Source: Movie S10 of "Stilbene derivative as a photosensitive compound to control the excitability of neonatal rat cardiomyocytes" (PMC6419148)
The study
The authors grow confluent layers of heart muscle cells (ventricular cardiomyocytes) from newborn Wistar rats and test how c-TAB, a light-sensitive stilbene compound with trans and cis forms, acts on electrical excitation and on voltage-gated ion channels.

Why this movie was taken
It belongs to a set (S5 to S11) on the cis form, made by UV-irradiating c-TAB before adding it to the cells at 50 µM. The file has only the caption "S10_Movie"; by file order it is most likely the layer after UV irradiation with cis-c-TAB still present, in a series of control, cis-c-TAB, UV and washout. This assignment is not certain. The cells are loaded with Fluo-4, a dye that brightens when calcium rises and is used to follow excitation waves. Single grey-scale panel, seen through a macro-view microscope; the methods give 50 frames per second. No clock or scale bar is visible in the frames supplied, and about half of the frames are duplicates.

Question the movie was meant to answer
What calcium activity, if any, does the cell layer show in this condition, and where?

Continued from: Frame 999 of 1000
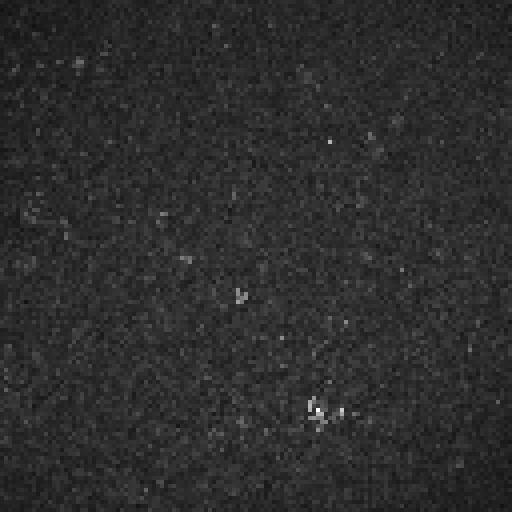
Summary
Newborn rat ventricular cardiomyocytes form a sheet normally coupled by gap junctions, in which sodium current spreads excitation and L-type calcium current triggers sarcoplasmic reticulum release. Fluo-4 should report each beat as a moving band. In this recording, at most about 20 s and less if duplicates stretch it, the sheet conducts no wave.

What it does show is local. From the first second, cell-sized points brighten and fade on their own, typically lasting 0.7-0.8 s at half height at most, and many fire again in the same place. One site above the V-shaped cluster fires seven times, and a pair of points below the cluster fires four times, always with the far point leading. These sustained rises far outnumber equivalent falls and outlast the noise of quiet areas, so averaged sensor noise is a poor explanation. Sarcoplasmic reticulum release cleared by SERCA and sodium-calcium exchange is the likeliest source, though not directly tested. The V-shaped cluster stays bright with small internal changes, and the compact spot pulses repeatedly.

Around frames 285-360 a faint, smooth glow covers much of the sheet, strongest in a lower corner (about 5% in the mean, 16% in the corner). Its regions rise almost together and without cell-sized grain, unlike a conducted wave, so stray light, focus or fluid movement is likelier than excitation, but a weak regional calcium rise is possible.

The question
The layer shows no propagated calcium wave anywhere in the field. Its calcium activity is probably scattered, unsynchronised and repeating release at individual sites, often near the V-shaped cluster, in the upper sheet and at the edges. None of it excites the surrounding sheet. Frames 37-93, 203-250, 337-405, 501-550, 631-705 and 857-975 show the most active site.

The cause remains open. The companion recordings S5, S8 and S11 show waves crossing their layers, with fronts made of cell-sized points; S6, S9 and this one show no such front. If S8 to S11 are control, cis-c-TAB, UV and washout, excitation was lost with the compound, was not restored by UV, and came back on washout. That would favour reversible block of sodium or calcium current over simple quiescence, but the assignment is uncertain and pacing is not visible. Block by a cis form cannot be assumed from related compounds: with azoTAB the trans form suppressed excitation and the cis form had no detectable effect (PMC4807758).

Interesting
1. The site above the V-shaped cluster fires seven times at intervals of about 1.2-4.5 s at most, and the event after the shortest gap is the weakest. A sarcoplasmic reticulum store that needs time to refill would behave this way while conduction is absent. Confidence is moderate for a real repeating source and low for the mechanism. Ryanodine or thapsigargin, with higher-magnification raw imaging, would test it.

2. Below the cluster, two nearby points fire in the same order four times, 0.2-0.4 s apart, about every 5 s at most, while the spot between them stays dark. A slow calcium signal passing between neighbouring cells, or hidden within one, could link them; electrical conduction would be far faster. Gap-junction block at higher magnification would help.

3. A faint patch in the upper sheet creeps steadily toward the edge throughout the movie, while the sheet around it does not move and the V-shaped cluster shifts only slightly. The continuous path favours a loosely attached cell or drifting debris over different cells brightening in turn. The V-shaped cluster may itself be damaged or dye-rich cells. Phase contrast and a viability stain would identify both.

